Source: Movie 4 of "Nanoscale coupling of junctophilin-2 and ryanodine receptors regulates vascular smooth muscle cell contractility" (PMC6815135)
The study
The authors use silencing oligonucleotides (morpholinos) to lower junctophilin-2 (JPH2), a protein that tethers the sarcoplasmic reticulum to the plasma membrane, in small arteries isolated from adult male mice. They test what JPH2 does in calcium signalling and contraction of arterial smooth muscle cells.

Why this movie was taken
It is the knockdown half of a pair; another movie shows an artery given control morpholinos. An intact cerebral artery was cultured for 48 h with Jph2-targeting morpholinos, loaded with the calcium indicator Fluo-4-AM (grey scale, brighter when calcium rises), mounted on glass pipettes, pressurized to 60 mmHg and kept at 37 °C. No stimulus is described for these recordings. Single panel, spinning-disk confocal, 60x objective. Images were acquired every 18.9 ms (about 53 per second), but the file has 130 frames and its printed clock runs from 00:00 to 00:10 s, so the file probably does not show every acquired image. Scale bar 10 µm.

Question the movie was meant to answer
What spontaneous calcium signals, if any, occur in the wall of an artery treated with Jph2-targeting morpholinos, and where, how often and how long do they occur?

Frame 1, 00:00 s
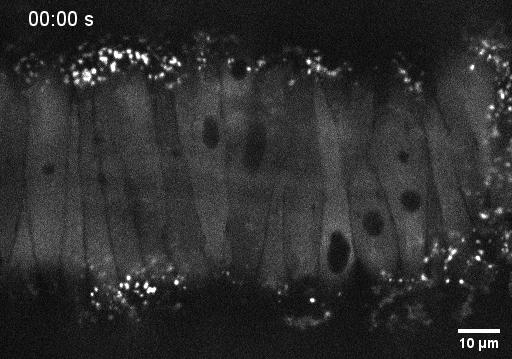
The wall of this pressurized cerebral artery is built from spindle-shaped smooth muscle cells that wrap around the vessel and lie side by side, so that their joint shortening narrows the lumen. Pressure normally depolarizes these cells, and calcium entering through voltage-gated channels drives contraction. From other work, ryanodine receptors on sarcoplasmic reticulum close to the plasma membrane also release brief, local calcium sparks. These open BK potassium channels, which hyperpolarize the cell and oppose constriction. JPH2 tethers the two membranes, so lowering it tests whether spontaneous release, and its coupling to the plasma membrane, depends on that contact.

At this instant most muscle cells look quiet, with Fluo-4 dim and diffuse along them. The narrow cell with the large dark oval stands out: it is clearly brighter than its neighbours both around the oval and along its tapered part, so it is probably already in a calcium rise, although heavier dye loading could look the same in one frame. Milder differences between the other cells could reflect loading or focal depth. The sharp dark ovals exclude the dye; they may be vacuoles or nuclei, although nuclei often do fill with Fluo-4. The bright puncta crowd the edges of the muscle layer, probably as dye trapped in organelles of adventitial or other perivascular cells, and should not be read as sparks unless they flash. One frame cannot establish silence elsewhere, since in pressurized mouse cerebral arteries sparks last less than about 0.4 s (PMC10433456).

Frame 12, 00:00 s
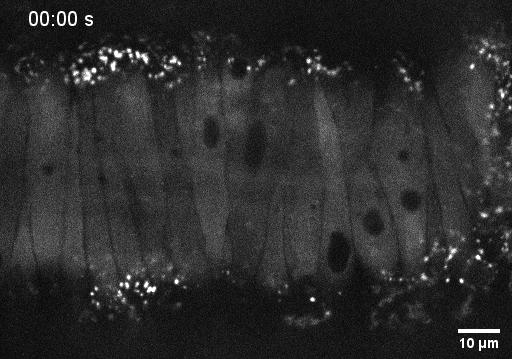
Two smooth muscle cells are handling calcium that was already raised when the recording began. The narrow cell with the large dark oval starts bright around that oval. Within a few frames Fluo-4 dims there and rises toward the cell's opposite tapered end, where it stays raised. That order suggests the tail of a calcium wave moving along the cell, probably release spreading between sarcoplasmic reticulum sites through ryanodine or IP3 receptors, though no sharp front is visible. A slender cell nearer the perivascular cluster, with two dark-spotted cells in between, fades over most of its visible length within about a second, probably through SERCA reuptake and plasma membrane extrusion.

Neighbours hold nearly steady, which argues against a focus shift and for cell-by-cell signalling, and the wall does not narrow. No clear focal spark is evident yet, but brief ones could fall between displayed frames. The bright puncta never flash, supporting trapped dye.

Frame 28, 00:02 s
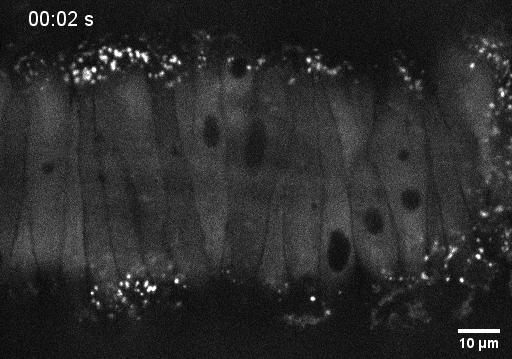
Calcium signalling in this wall is recurring and passing through different cells at different times. The narrow cell with the large oval holds its raised calcium at the tapered end for most of the interval, then clears much of it within roughly half a second. By 2 s, Fluo-4 has jumped again around the oval, where the earlier signal began. This supports a repeating wave from a preferred site, probably through sarcoplasmic reticulum refilling and renewed release, although the new wave's spread is not yet visible.

As the tapered end dims, the adjoining wedge-shaped cell brightens over a few frames along its visible length, up to the shared border. The timing could reflect gap-junction coupling or chance.

A much smaller kind of signal also appears. On the other side of the tapered end, the muscle is lit at about 1 s by a patch a few micrometres across, roughly 20% above its own baseline and gone within one or two displayed frames; a similar flash follows about 0.8 s later a few micrometres away. Their size and brevity fit calcium sparks, released by a cluster of ryanodine receptors, though both are faint. The vessel wall does not visibly constrict, as expected if neighbours fire out of step.

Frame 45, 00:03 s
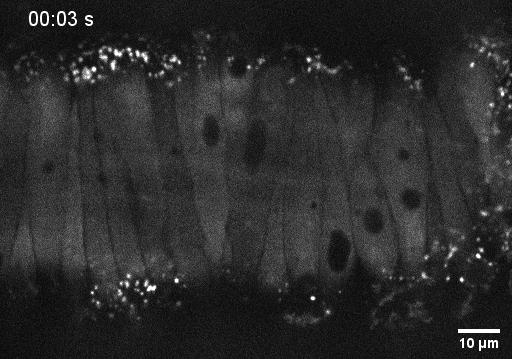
The second calcium rise in the narrow cell now spreads, making a repeating intracellular wave the best reading. Fluo-4 stays high around the large oval for about a second, with a second flare there near the end, while the signal passes mid-cell and then reaches the opposite tapered end and its very tip before weakening. The advance covers about 30 µm in a little over a second. This repeats the earlier direction at roughly 30 µm/s, consistent with sarcoplasmic reticulum sites relaying release by calcium-induced opening of ryanodine or IP3 receptors.

The wedge-shaped neighbour clears within about half a second while the narrow cell is still raised, so any calcium coupling between them is loose. The slender cell beside the perivascular cluster then brightens locally near one end, and the patch moves along the cell while fading. It travels opposite to the narrow cell's wave, suggesting that each cell has its own initiation site.

At about 3 s a muscle cell far along the vessel gives a different signal: a patch about 4 by 6 µm jumps by a fifth within one displayed frame, stays put and fades within about 0.3 s. That is close to a calcium spark in size and duration, and too confined for a wave. The wall still does not visibly narrow.

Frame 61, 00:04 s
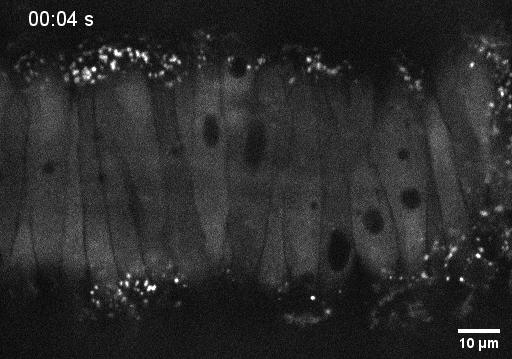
The slender muscle cell beside the perivascular cluster, apparently the one that carried the weak wave, now releases calcium twice from nearly the same place. Fluo-4 first jumps in a patch about 10 µm long that spans the cell's width, part-way along the cell, then extends roughly twice as far within about 0.2 s and fades. About half a second after the first jump, the same region flares again, brighter, then spreads along the cell and weakens, but remains raised now.

The repeat supports a preferred initiation site, probably a cluster of ryanodine or IP3 receptors in sarcoplasmic reticulum that was only partly emptied or refilled quickly. This release is larger and longer-lasting than a typical spark; a spark could still have triggered it. By contrast, the muscle cell far along the vessel flashes again from the spot it used about 1.5 s earlier: a small seed appears in one displayed frame, grows to several micrometres and about 30% above baseline in the next, and is fading now. Its return to one spot suggests a fixed spark site.

Cells adjacent to the slender cell stay steady, so its release remains confined to one cell. The narrow cell with the large oval gives one more weak rise around the oval and then clears, and the wall does not visibly narrow.

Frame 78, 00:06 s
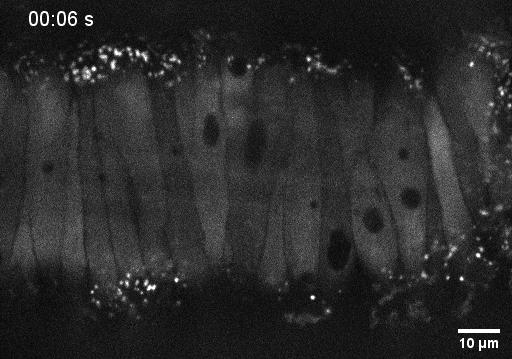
The slender muscle cell beside the perivascular cluster moves from separate flares to a sustained, cell-wide calcium rise. Fluo-4 jumps again in the same preferred half of the cell, before the previous release has cleared. About 0.6 s later the far half, toward the cluster, brightens within a single displayed frame and most strongly near its end, while the middle barely changes. A second release region in that half explains this better than a slowly travelling front. The first half then flares once more and stays highest now.

Release is therefore recurring faster than SERCA and plasma membrane pumps can remove the calcium, so successive releases probably add together, and calcium entry may help. The neighbours away from the cluster stay nearly steady; the area flanking it on the cluster side rises by about a fifth for roughly a second and then falls, without sharing the plateau. A shared depolarization of the wall is therefore unlikely.

Two briefer signals appear elsewhere. A thin muscle cell farther along the vessel flashes in a patch about 5 µm across, nearly 40% above baseline in one displayed frame and faded within about 0.4 s, a good candidate spark. At about 5 s the narrow cell releases calcium around its large oval for about 0.3 s, but this does not reach the tapered end, so it looks like an aborted wave. From other work, sparks favour relaxation through BK channels, whereas the slender cell's broad rise could activate myosin through calmodulin; even so, it does not visibly shorten.

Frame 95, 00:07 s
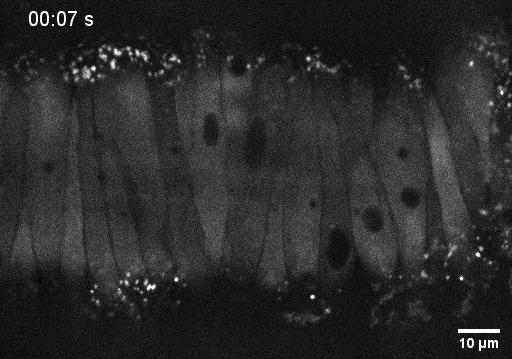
The slender muscle cell beside the perivascular cluster is now oscillating on top of its raised calcium, rather than holding a steady plateau. The initiating half fades until Fluo-4 is nearly even along the cell, then flares again about 1.1 s after its last flare began. The same half is brightest once more about half a second later. Repeated release from one preferred site, with incomplete clearance between events, fits partial refilling of the sarcoplasmic reticulum by SERCA and renewed opening of ryanodine or IP3 receptors. Pulsed calcium entry could produce a similar rhythm.

The tapered end of the narrow cell brightens abruptly within one displayed frame, weakens, and flares again about 0.3 s later, while the region around its oval stays dim. That end therefore releases calcium on its own, rather than only receiving waves from the oval.

Two other cells give spark-like signals. The cell with the small dark oval flashes beside that oval, from a seed to a patch about 4 by 8 µm and nearly 40% above baseline, then fades over about half a second. Near 7 s another cell, between it and the narrow cell, lights a patch about 5 by 7 µm by about 50% for a single displayed frame, with only a faint spread left by the next. This is the clearest candidate spark so far: local, abrupt and not propagating. The muscle cells flanking the slender cell do not clearly follow its rhythm, and the wall still does not visibly narrow.

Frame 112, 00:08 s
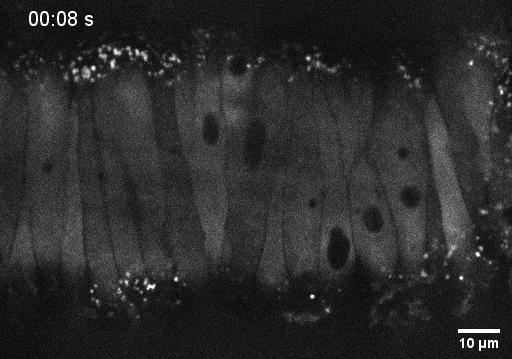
Spark-like release now comes from several cells close together in time, while the narrow cell begins another wave. The far-off cell that flashed at about 3 and 4 s lights the same spot again by about a fifth; about 0.3 s later the cell with the small oval repeats its flash; and one frame after that the muscle near the narrow cell's tapered end lights a patch about 4 by 8 µm, nearly 50% above baseline, that starts as a small seed and fades within about 0.3 s. None travels along its cell. Repeats at the same spots point to fixed ryanodine receptor clusters, and the near coincidence may be chance, since these cells are not all neighbours.

The narrow cell's tapered end stays raised for about a second while its oval region is dim. As that end fades, Fluo-4 rises sharply around the oval, about 3 s after the brief release there. The cell therefore holds at least two excitable sarcoplasmic reticulum regions. The wedge-shaped neighbour brightens locally twice, about 0.4 s apart, and is still slightly raised; these patches are faint, and may be sparks or small aborted waves.

The slender cell beside the perivascular cluster keeps oscillating: its preferred half flares again about 0.8 s after the last flare began, and its half toward the cluster now rises to match it. The wall still does not visibly narrow.

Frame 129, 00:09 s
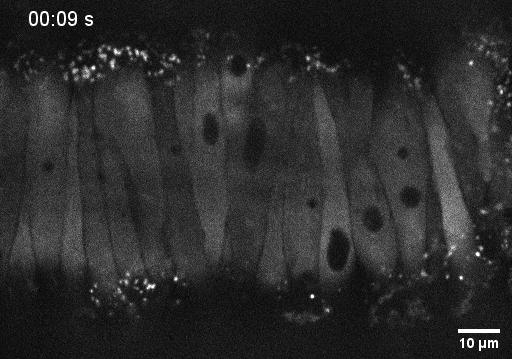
The narrow cell with the large oval now propagates its new release along its whole length, the strongest wave it has launched during the recording. Fluo-4 rises first around the oval, reaches mid-cell within about half a second, then brightens the opposite tapered end, roughly 35 µm away, within about a second. The direction and speed match its earlier wave, supporting relayed sarcoplasmic reticulum release from a preferred site. This time the oval end has not cleared when the far end peaks, so the whole cell is raised, probably because release outpaces SERCA and plasma membrane extrusion.

The slender cell beside the perivascular cluster stays raised, and its highest calcium shifts from the preferred half to the half toward the cluster, which keeps climbing while the preferred half dips and flares again. This fits a second release region there and incompletely cleared releases. The cells between these two remain nearly steady, so their activity looks independent, and neither active cell visibly shortens.

Spark-like release continues alongside. The cell that gave the clearest flash near 7 s fires again from the same spot about 2.4 s later, again nearly 50% above baseline for one displayed frame, and the far-off repeating site flashes by about a fifth. Both waves and local, non-propagating release therefore persist in this Jph2-morpholino artery; what these sparks do to BK channels is not reported by the dye.

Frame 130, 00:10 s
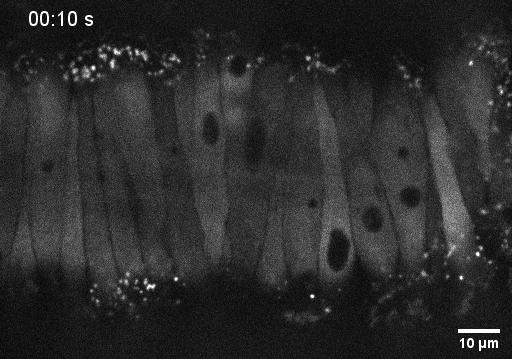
The narrow cell with the large oval is still filled by its wave as the recording ends. Only one displayed frame has passed, and Fluo-4 has not measurably fallen along the cell: it is level through the middle and tapered end and, if anything, slightly higher around the oval. Release there is probably still keeping up with SERCA and plasma membrane extrusion, and its clearance is not seen.

The slender cell beside the perivascular cluster also holds its level, highest in the half toward the cluster, with no clear new flare. The cells between these two remain nearly steady.

Over about 10 s, this Jph2-morpholino artery shows two kinds of spontaneous signal: asynchronous waves and sustained rises in a few cells, lasting from tenths of a second to seconds, and small flashes that stay local, last mostly 0.1 to 0.4 s and recur at the same spots in several other cells. From other work in this preparation, sparks are defined as shorter than 0.4 s and narrower than 5 µm (PMC10433456), so most of these flashes are spark-like, though often somewhat longer along the cell. Spontaneous release therefore persists under the treatment, without visible narrowing. Skipped frames could hide further sparks, and a change in their rate or in their BK coupling cannot be judged from this artery alone.

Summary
Smooth muscle cells in this pressurized artery wall raise calcium one cell at a time, in two forms: waves and sustained rises in a few cells, and small spark-like flashes in several others. Both probably come from sarcoplasmic reticulum, through ryanodine receptors and perhaps IP3 receptors in the waves. At 0 s, the narrow cell with the large dark oval and the slender cell beside the right-hand perivascular cluster are already raised, and both later clear. The narrow cell's signal moves from the oval to its far tapered end; its second wave starts at the oval at about 2 s and spreads by 3 s at roughly 30 µm/s. The wedge-shaped neighbour brightens at about 2 s, then clears.

From 3 to 6 s the slender cell passes from a weak wave, through repeated flares in one region, to a cell-wide rise that lasts to the end. The narrow cell gives a brief release confined to the oval at about 5 s, releases from its tapered end alone at 6 to 8 s, and starts its strongest wave at about 8 s; it is still filled at 10 s. About ten clear focal flashes at five sites appear between 3 and 10 s. The wall does not visibly narrow.

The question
Spontaneous signals do occur in the Jph2-morpholino artery. The focal flashes are about 4 to 5 µm across and 6 to 9 µm along the cell, 20 to 50% above baseline, and mostly last 0.1 to 0.4 s without travelling. The clearest fire at about 7 and 9.5 s from one site; another site fires at about 3, 4, 7 and 9 s. They are close to the spark definition used in pressurized mouse cerebral arteries, under 0.4 s and under 5 µm, with waves filling over half the cell for 0.5 to 2 s (PMC10433456). The narrow cell's waves start around its oval at about 2 and 8 s and last one second or more; the slender cell flares every 0.5 to 1.2 s from 4 to 9 s.

Sparks and waves therefore persist with JPH2 lowered. The companion control artery also shows brief local flashes and broader rises, so their presence does not separate the two. One artery of each over 10 s, with displayed frames skipped, cannot show a change in rate. In mouse mesenteric artery cells, JPH2 knockdown left spark amplitude unchanged, raised spark frequency and spread, and weakened BK coupling (PMC6721949). Fluo-4 does not report that coupling.

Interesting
First, sparks recur at fixed spots while the treatment should have loosened the membrane contacts. Release sites may not need JPH2 to fire, or enough JPH2 may remain. I am confident of the recurrence, not its cause. Recording BK currents with the flashes, and staining JPH2 afterwards, would test whether they still reach the membrane.

Second, the slender cell's releases add up to a sustained rise without visible shortening, and its two halves can brighten separately. Clearance may lag behind release, or one cell's force may be too small to move a pressurized wall. Blocking SERCA, ryanodine receptors, IP3 receptors or calcium entry, while tracking diameter, would test it.

Third, the narrow cell holds at least two release regions: its oval can flare without the tapered end, and the reverse. I am fairly confident. The wedge-shaped cell brightens as the narrow cell's tapered end dims, at about 2 s and faintly near 8 s; this could be loose gap-junction coupling or chance, and I have low confidence. Cross-correlating many pairs, with and without a gap-junction blocker, would separate these.

